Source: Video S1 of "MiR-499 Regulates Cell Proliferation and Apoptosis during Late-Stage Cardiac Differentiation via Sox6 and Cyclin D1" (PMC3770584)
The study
The authors use mouse P19CL6 cells, a line derived from P19 embryonal carcinoma cells and used as a culture model of heart muscle cell differentiation, to test what the microRNA miR-499 and its proposed target Sox6 do during differentiation.

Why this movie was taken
It is part of the basic check of the differentiation system. The file has no descriptive caption; from where the text cites it, it should show P19CL6 cells grown attached to a dish and treated with 1% DMSO for 12 days to induce cardiac differentiation. The text implies ordinary P19CL6 cells, not the miR-499 or Sox6 overexpressing lines, but the file does not say so. Cultures at late stages are multilayered. The view is a single greyscale panel, apparently transmitted light, with no marker or label mentioned. The first and last frames look different, so the field or focus may change during the movie. Frame interval, magnification and scale are not given; about half of the 880 frames are duplicates.

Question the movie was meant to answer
What do the cells look like after induction, and is there any movement in the culture, where, and with what pattern in time?

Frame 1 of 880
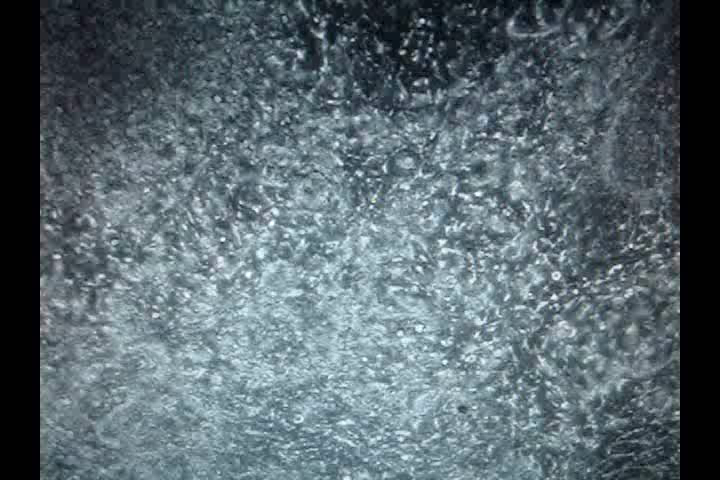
P19CL6 cells are embryonal carcinoma cells that 1% DMSO can push through mesoderm toward heart muscle. In other work on this line, cells crowd into layers and some switch on cardiac transcription factors such as Nkx2.5 and GATA4, then build sarcomeres. Pacemaker-like cells can then fire spontaneously; calcium entry triggers calcium release from the sarcoplasmic reticulum, myosin pulls on actin, and gap junctions spread the excitation so that a patch shortens together. The study asks how miR-499, which is encoded within a myosin gene, and its proposed target Sox6 tune this programme. This movie tests the baseline: whether the induced culture moves, and whether any movement is rhythmic and shared between cells.

The culture has already grown into a crowded, uneven sheet, consistent with about 12 days of induction. Individual borders are mostly lost where cells overlap, and elongated cells lie roughly parallel in places, especially along the lower part of the sheet. Small, bright, round bodies scattered over it are probably loosely attached or dying cells, common in dense cultures. Contrast here comes from cell thickness and refraction, so alignment alone cannot identify cardiomyocytes; fibroblast-like cells also align. A single frame cannot show contraction, so repeated, local displacement that relaxes back is the evidence to look for.

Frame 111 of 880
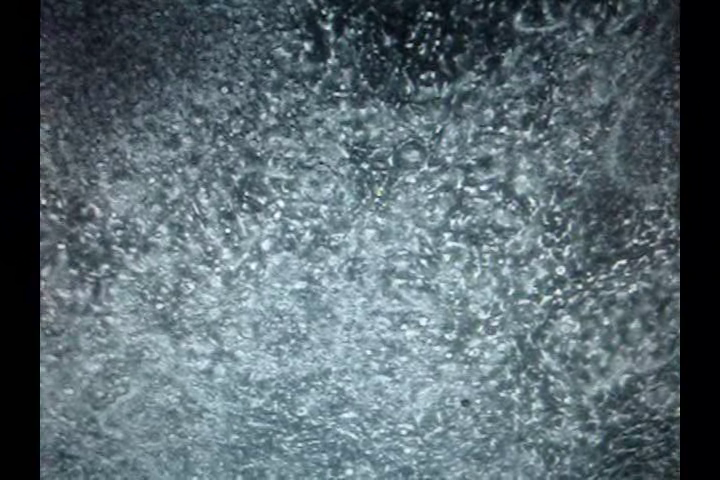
The P19CL6 sheet is already beating: it contracts and relaxes four times over this interval, near frames 17, 41, 69 and 93, about 25 frames apart, and lies relaxed at the end. At each beat the flatter cells on the side away from the dark region slide toward the ring-shaped cell, and cells between that cell and the aligned strands are drawn inward; within about 4 frames nearly all of them spring back. In the better-caught beats about a third to a half of the visible sheet moves clearly. The bright round cell by the aligned strands and the small dark body hardly take part, so this is not the camera or dish moving.

Inward pull followed by recoil is what cardiomyocytes do when a calcium rise lets myosin shorten their sarcomeres and calcium is then pumped away, although calcium is not imaged. The even spacing suggests a pacemaker within the culture. In other work this line starts beating spontaneously about 9 to 11 days into DMSO treatment (PMC2398777), which fits a culture at day 12. The brief softening of the whole view near frame 30 falls between beats and is a focus change.

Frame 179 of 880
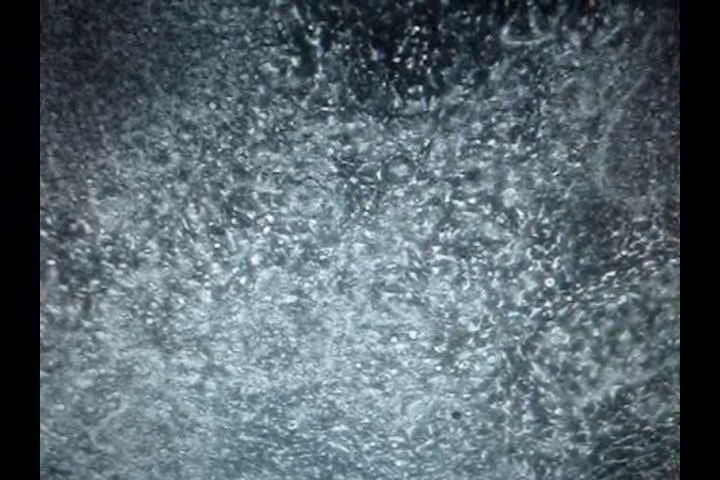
The P19CL6 sheet beats three more times in this interval, near frames 117, 145 and 169, and is relaxed again by the end. The patch below and to the right of the ring-shaped cell shows the contracted state plainly near frame 169: a bright curved edge appears beside a darker centre, then vanishes within about 4 frames. The patch is one part of a much wider contraction, because flatter cells on the far side of the sheet move toward the ring-shaped cell at the same moment, while the aligned strands stay almost still.

Cells that shorten also thicken and tilt, which changes how they refract light, so the curved edge probably marks cells folded or lifted by the pull. Opposite sides moving toward the middle and then returning cannot come from the camera or dish. The different parts move within the same 4-frame picture update, so excitation probably spreads through electrically coupled cells, as gap junctions allow in heart muscle, but the movie is too coarse to show a wave. The spacing of about 25 frames continues, as one steady pacemaker would produce.

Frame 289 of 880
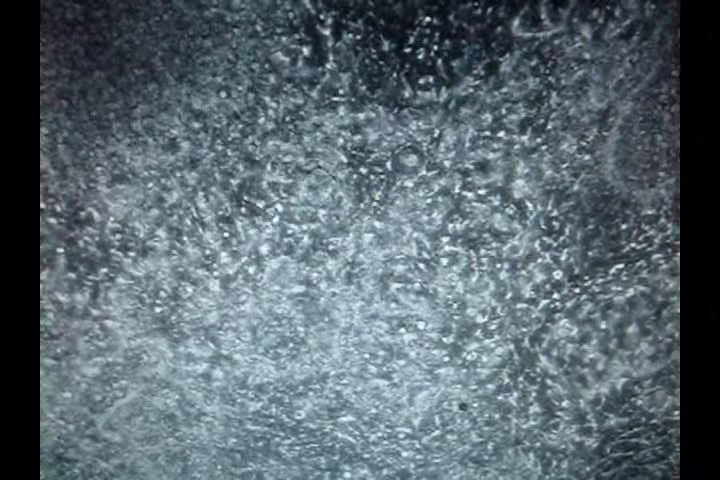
The P19CL6 sheet keeps beating, with contractions near frames 193, 221, 249 and 273, each followed by recoil within a few frames. The same cells move in the same directions every time: the flatter cells are pulled toward the ring-shaped cell, those nearest the aligned strands are pulled inward, and cells bordering the dark region move toward the middle of the sheet. A pattern this repeatable suggests that the contractile cells and their anchorage stay fixed from beat to beat.

The intervals, 24 to 28 frames, differ by no more than one step of the picture, which refreshes only about every 4 frames, so the rhythm is regular as far as can be seen. Between beats the cells return to their previous outlines and neighbours, so the muscle relaxes fully enough to leave no lasting deformation. The slow common drift of the whole culture is separate and is probably camera or dish motion. The contraction near frame 221 relaxes over two steps, which may only mean that the picture refreshed while the cells were still lengthening.

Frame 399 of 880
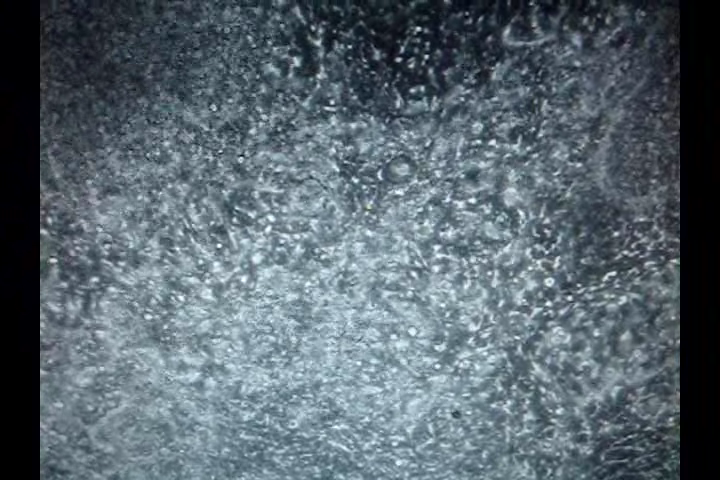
The P19CL6 sheet contracts near frames 299, 323, 351 and 371, and is contracted again as the interval ends at frame 399. The patch below and to the right of the ring-shaped cell moves together with the flatter cells beyond it, all toward the middle of the sheet, and each completed beat recoils within about 4 frames. Spacing stays between 20 and 28 frames, so firing by the presumed pacemaker is still nearly regular.

The beat near frame 299 looks weak. Cardiomyocytes might shorten less when the calcium released is smaller, but the contracted phase lasts about as long as one picture update, so its peak could simply have been missed. The strength of single beats is therefore unreliable, whereas their timing is sound to within about 4 frames. A sideways nudge and drift of the whole culture between about 305 and 330 is camera or dish motion on top of the beating, and does not hide the beat at 323.

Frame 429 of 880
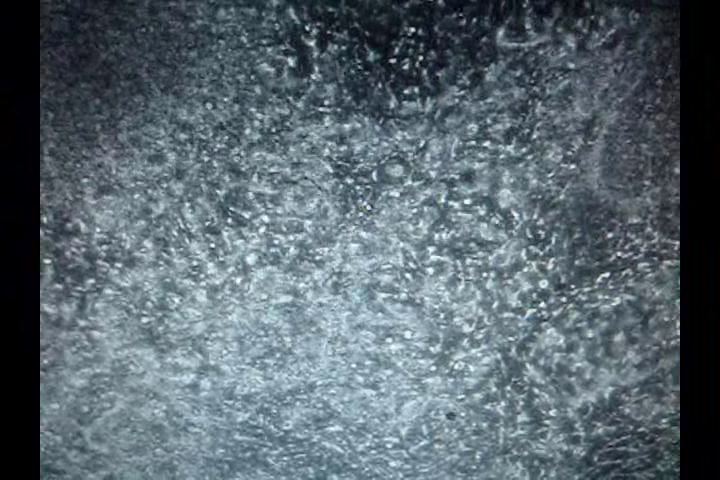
The P19CL6 sheet opens this interval contracted, relaxes by about frame 403, beats once more near frame 419 and has largely relaxed by about 423. In the patch below and to the right of the ring-shaped cell, the bright curved edge beside a darker centre disappears as the surrounding cells slide back outward, which links that edge to the shortened state. The second contraction draws in the same cells, in the same directions.

Relaxation comes in two parts: most of the recoil is complete within one picture update, and a small remainder fades over the next 4 to 8 frames. That is what would be expected if cross-bridges detach quickly as calcium falls and the stretched, adherent neighbours then settle elastically, although neither calcium nor force is imaged. The quiet phase between beats is several times longer than the contraction, as in a beating heart cell that spends most of its cycle relaxed. Late in the interval the whole sheet begins to shift together, which is dish or camera movement.

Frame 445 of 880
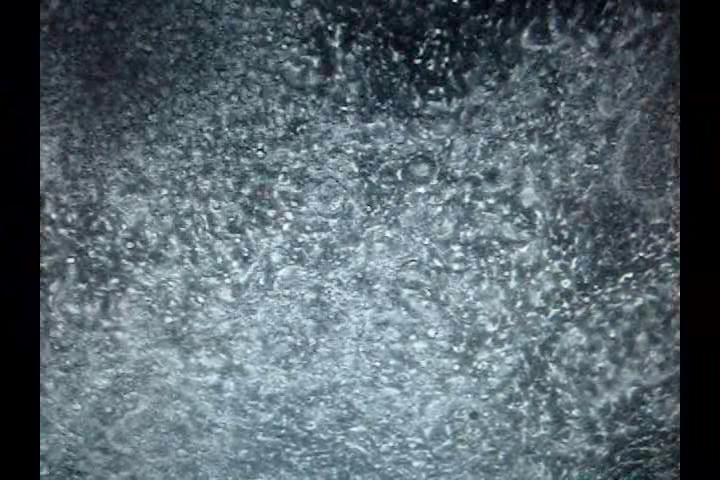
The P19CL6 sheet rests for most of this interval, then contracts near frame 443 and is still contracted at the end. The whole culture first slides slowly one way and then jumps back, which is dish or camera motion. Once that common movement is subtracted, cells on opposite sides of the sheet are displaced toward the middle in the same pattern as in earlier beats.

The timing supports this reading: the previous contraction was about 24 frames earlier, so a pacemaker firing at the established interval was due now. The beat and the jump happen together only by chance, and a nudge to the dish need not have triggered it. Shortening cardiomyocytes pull passive neighbours with them, so the movement reaches well beyond the patch below and to the right of the ring-shaped cell. Blur from the jump makes the size of this contraction uncertain. Relaxation has not yet begun.

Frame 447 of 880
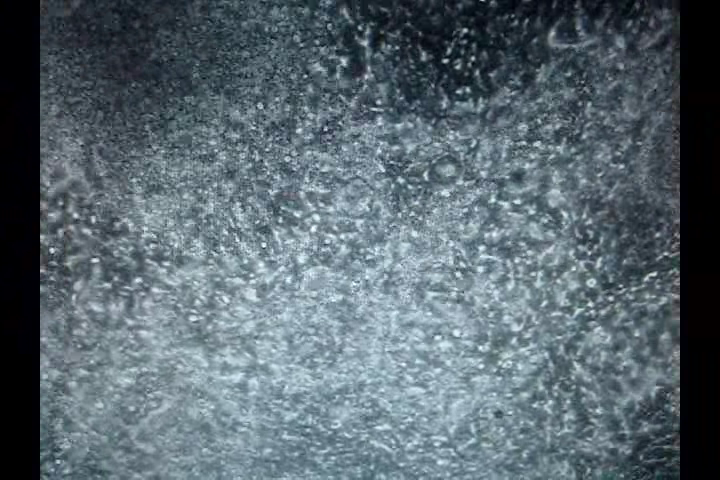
The P19CL6 sheet relaxes during this very short interval while the whole culture is carried sideways. With the common slide subtracted, about two thirds of the inward displacement has gone by frame 447, so cells on opposite sides are moving back to their resting places. This recoil makes the contraction just before it a genuine beat rather than an effect of the jump.

Fast release fits cross-bridges letting go as calcium is removed from the cytosol, with stretched neighbours and adhesion to the dish pulling the cells out again; calcium is not imaged here. The ring-shaped cell, the bright round cell by the aligned strands and the small dark body all travel nearly the same distance sideways, so that larger movement is still dish or camera motion. Compression during the slide roughens the fine texture, so cell shape in the patch below and to the right of the ring-shaped cell says little at this moment.

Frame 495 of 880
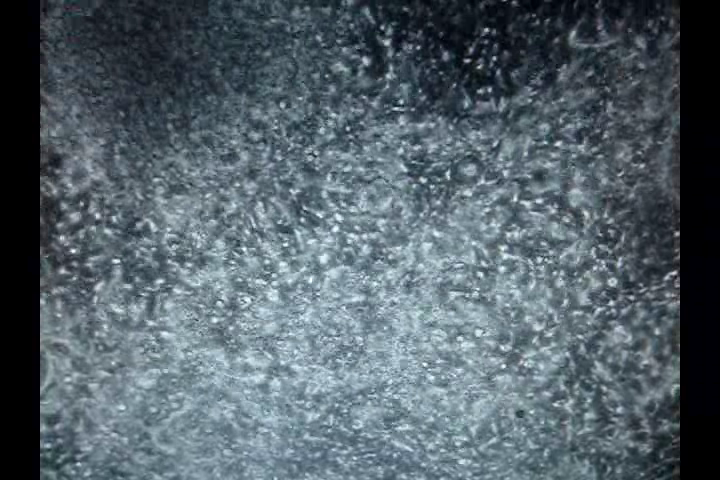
The P19CL6 sheet finishes relaxing at the start of this interval, then beats near frames 467 and 493. Each time, cells over about half of the visible sheet move toward its middle: flatter cells are drawn toward the ring-shaped cell, and cells from the opposite side, by the dark region, come to meet them. The first beat recoils by frame 471. The second is caught at its height for only about 2 frames, and by frame 495 the sheet is almost fully relaxed.

The beats come 26 frames apart, so the rhythm continues unchanged after the culture was moved, as expected if the pacemaker is intrinsic to the cells and does not depend on handling. The ring-shaped cell, the bright round cell by the aligned strands and the small dark body also travel together, mostly early and again near the end; this common travel is dish or camera motion and is distinct from the inward pull. The relaxed sheet keeps its neighbours and spacing between beats.

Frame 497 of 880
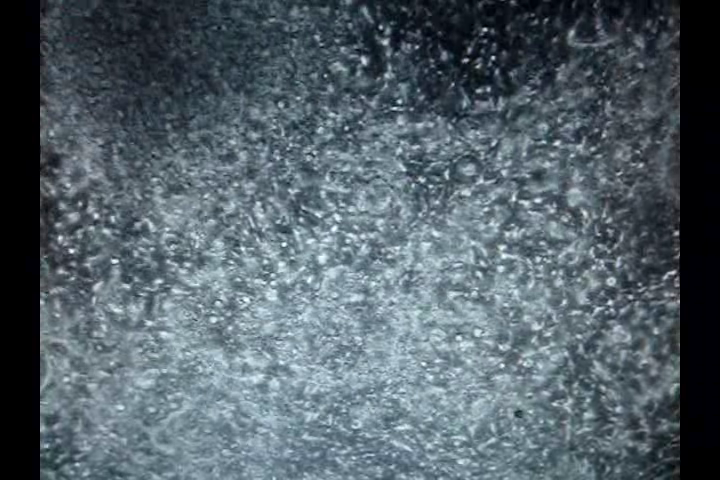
The P19CL6 sheet is almost completely relaxed during this very short interval. Cells on both sides of the sheet have returned nearly to their resting places from the contraction just before it, and only about a tenth of the usual beat displacement remains, with little change from start to end. A bright curved edge in the patch below and to the right of the ring-shaped cell is therefore not evidence of continuing contraction here; residual shape or image compression could leave it behind.

A small remainder after the main recoil is what a passive, adherent layer would show as it settles once cross-bridges have detached. The slight common shift of the ring-shaped cell, the small dark body and the far cells is dish or camera motion. The next beat is not due for most of a cycle, so this quiet says nothing against the rhythm.

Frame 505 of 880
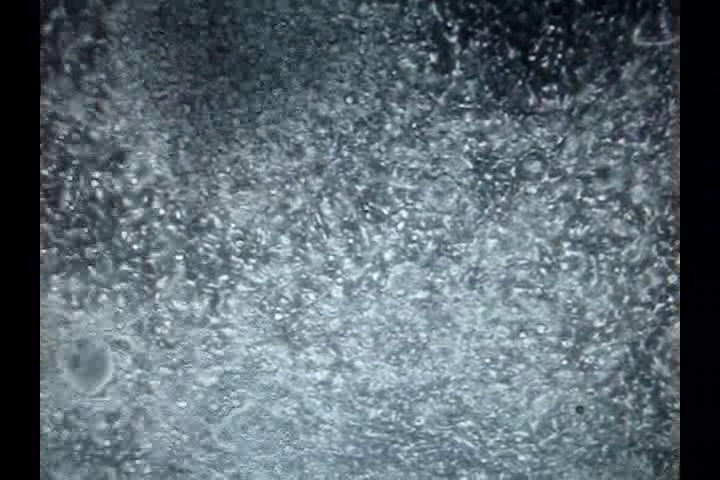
The P19CL6 sheet is carried a long way sideways as one cohesive layer, in abrupt steps, most simply because the dish or camera is being moved. The ring-shaped cell, the small dark body and the bright cells on the opposite side travel nearly the same distance without converging or recoiling, so cardiomyocyte shortening is not driving this.

The move brings more of the culture into view, including a smooth, round body many times wider than the nearby cells. Only its edge was visible before, so it entered view rather than grew. It could be a rounded aggregate or fluid-filled blister raised above the multilayer, but a bubble or floating debris is also possible.

Beneath the slide the sheet stays in its resting form, with no inward displacement once the common movement is subtracted. That is expected, because the last contraction was only a few frames earlier and the cells beat about every 25 frames. The large displacement here therefore belongs to the field, and the smaller inward pulls at each beat belong to the cells.

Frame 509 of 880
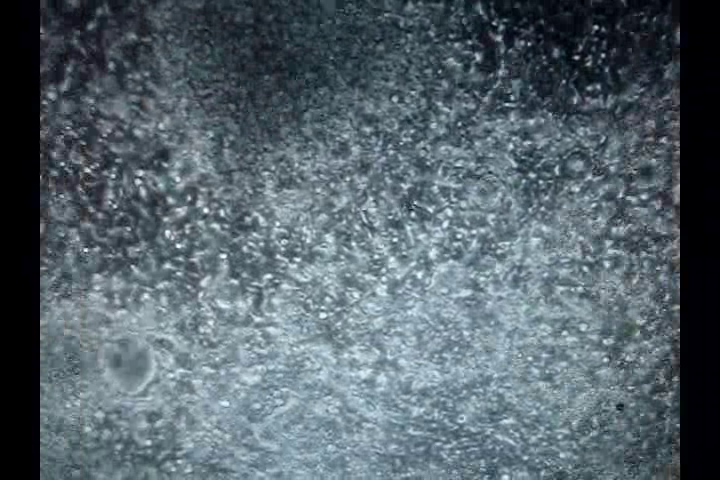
The P19CL6 sheet is in its resting phase here and shows no contraction. It is carried sideways once more as a single layer, in one abrupt step after a brief pause. The smooth round body, the small dark body, the small ring-shaped profiles and the pale rounded body in the central sheet all travel almost the same distance with no recoil. Beating cells instead draw opposite sides of the sheet together and release them, so dish or camera movement remains the cause of this step.

The smooth round body keeps its outline, its darker interior spot and its place among its neighbours. That slightly favours an aggregate or blister attached to the multilayer over loose floating material, although camera movement alone would carry both equally.

The absence of a beat fits the rhythm: the last contraction was about 16 frames earlier, and they come about 25 frames apart. The cardiomyocytes are therefore probably relaxed, with calcium stored back in the sarcoplasmic reticulum, though neither store nor cytosol is imaged.

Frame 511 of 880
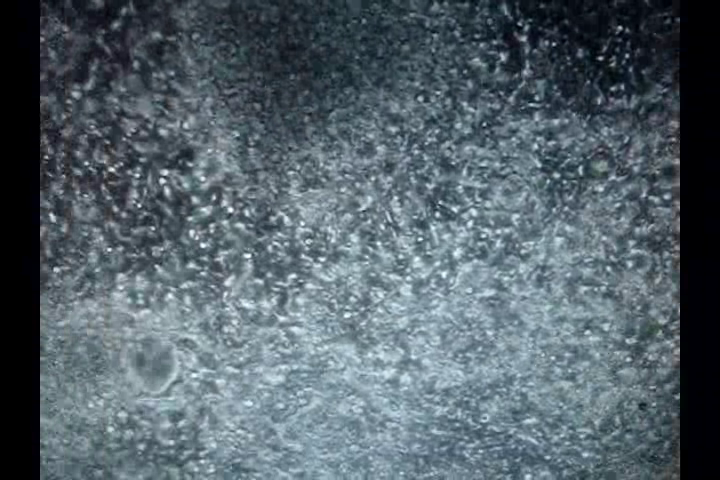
The P19CL6 culture remains between beats in this very short interval, while the sheet slides sideways again. The smooth round body, the small dark body on the far side and the ring-shaped profiles beyond the central sheet all travel nearly the same distance, with at most a trace of tilt. Between them, the bright rounded cells and the curved strand with its bright tip keep their spacing and shape. Sarcomere shortening would draw some cells inward more than others, so dish or camera movement is the likely cause.

The preserved arrangement fits a cohesive multilayer, in which refractile, loosely packed cells border a smoother layer of flatter, partly aligned cells. That difference could reflect mixed differentiation or simply local thickness.

The cells have now been quiet for about 18 frames since the last contraction, still within their usual interval of about 25, so the resting phase is not a pause in the rhythm.

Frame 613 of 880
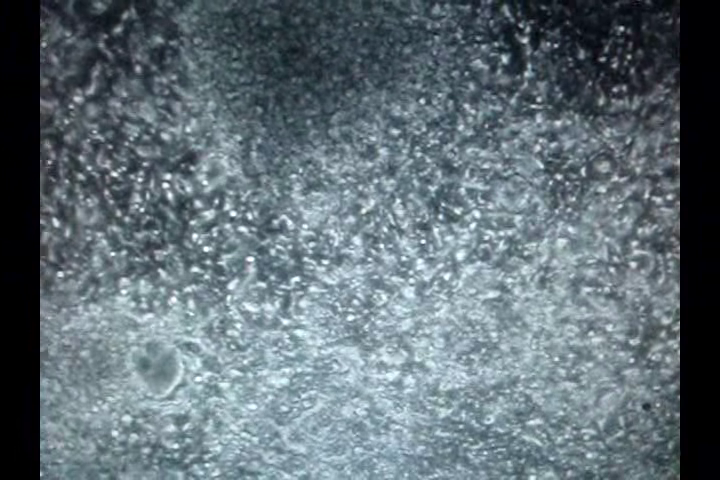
The P19CL6 multilayer beats four times in this interval, near frames 515, 543, 567 and 595, at spacings of 24 to 28 frames. With the field now almost still, the pattern is easy to see: the curved strand with its bright tip is pulled toward the middle of the sheet and loses its outline, refractile cells beside it follow, and cells from the dark region and from the smoother, flatter layer approach from opposite sides. All recoil within about 4 frames. The smooth round body hardly moves.

The contraction is the one seen before the culture was moved: the same cells shift in the same directions, and the pattern has travelled with them. That ties it to the tissue and excludes a fault of the optics or the image. About half or more of the visible sheet moves clearly in the strongest beats, although some of those cells are probably passive and simply attached to shortening cardiomyocytes. Neighbouring areas move within one or two picture updates, which favours electrical coupling but cannot show which cells fire first. The softening near frame 585 affects the whole view between beats and is a focus change.

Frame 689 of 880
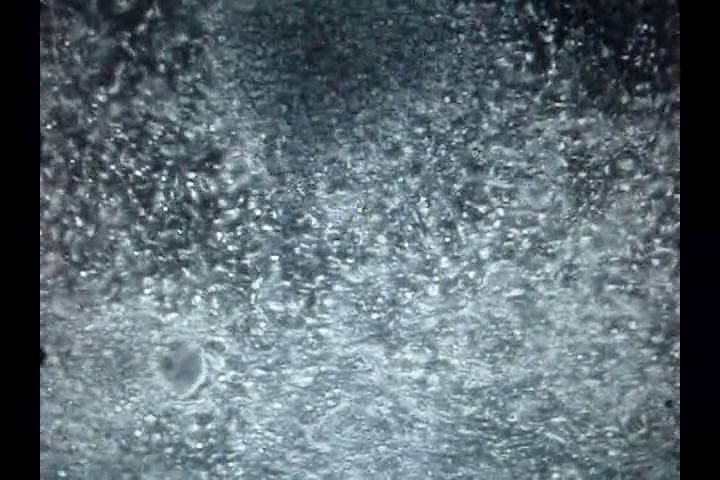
The P19CL6 multilayer keeps its rhythm, with contractions near frames 619, 645 and 669, about 25 frames apart. At the first and third, the curved strand and refractile cells are drawn toward the middle of the sheet, the flatter cells come in from the other side, and both spring back within about 4 frames. The beat near 645 appears much weaker and spreads over several picture updates.

A weaker contraction could mean less calcium released in that cycle, but the view is also softened by a focus change at that moment, and a short contraction can fall between picture updates. It is therefore safer to read it as a poorly recorded beat in its expected place. Other focus changes, near frames 631 and 683, fall between beats and blur still and moving cells alike, so they are not contraction. Toward the end, the whole culture begins to slide, and the smooth round body, strand tip and distant ring-shaped profile travel together, as dish or camera motion would produce.

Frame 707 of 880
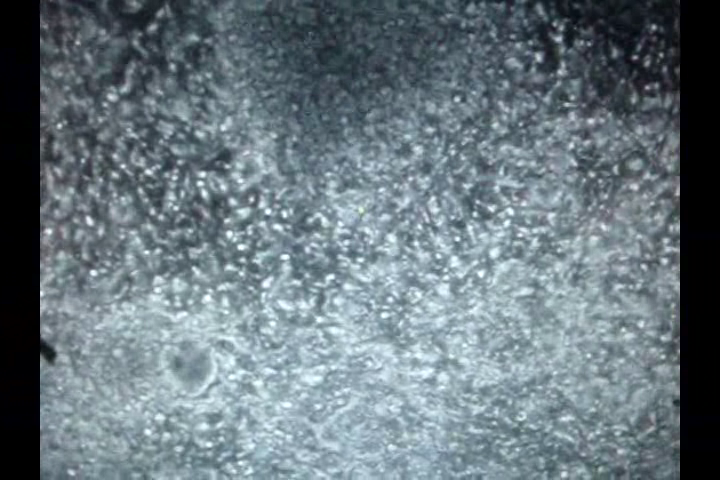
The P19CL6 multilayer beats once in this interval, near frame 693, and has recoiled by about frame 697. The curved strand and refractile cells are pulled toward the middle of the sheet while the flatter cells approach from the opposite side, over more than half of the visible sheet. This happens during the last part of the sideways slide, but the inward pull remains after the slide is subtracted, and it comes 24 frames after the previous contraction, as the rhythm predicts.

The cells then rest to the end of the interval. The smooth round body, strand tip and distant ring-shaped profile shift almost equally during the slide, which is dish or camera motion. Refractile cells also broaden and sharpen at times, but the round body's rim softens with them, so those changes are shifts of focus and not muscle thickening. Local inward movement with recoil, rather than sharpness, is the dependable sign of contraction in this culture.

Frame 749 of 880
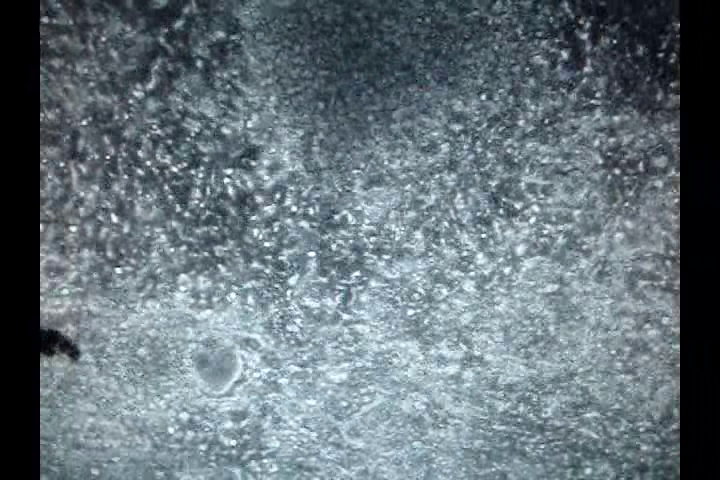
The P19CL6 multilayer beats twice in this interval, near frames 717 and 745, 28 frames apart, and has relaxed by the end. Refractile cells and the curved strand are pulled toward the middle of the sheet, where outlines crowd together and change shape, and cells from the dark region and the flatter layer move in to meet them. The first beat recoils by frame 721 and the second by frame 749. The smooth round body stays nearly in place apart from the common slide that starts just before the second beat.

Opposite sides moving inward and then returning is contraction, and a change of focus would not produce it. Cardiomyocytes that shorten and thicken would crowd and tilt their neighbours in this way, which accounts for the altered texture. The strand and some refractile cells may be passive tissue hauled by muscle elsewhere, because the movement alone cannot separate pulling cells from pulled ones. The slide itself carries every landmark equally, as dish or camera motion does, and the beat continues through it.

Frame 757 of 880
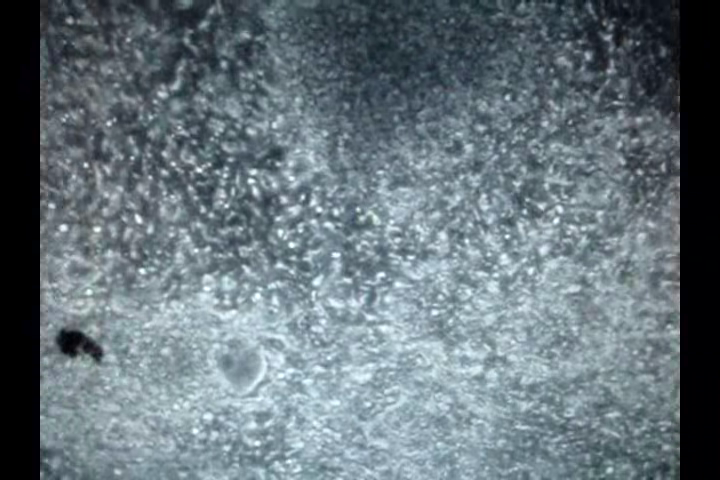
The P19CL6 multilayer is relaxed between beats here, while the culture slides steadily as one sheet. The smooth round body, the bright tip of the curved strand, the refractile cells above them and the opaque dark body coming further into view all travel nearly the same distance in one direction. Contracting cardiomyocytes draw opposite sides of this sheet inward and release them, and none of that remains once the slide is subtracted, so dish or camera movement is the cause.

Refractile cells broaden and soften toward the end, but the round body's rim softens too and the strand stays recognisable, so focus has shifted. The cells keep their neighbours throughout, which fits a cohesive, adherent layer. The opaque body could be a dense clump of dead cells or debris; it moves with the sheet, but that does not prove attachment. The last contraction ended as this interval began, so a quiet phase is expected now in a culture that beats about every 25 frames.

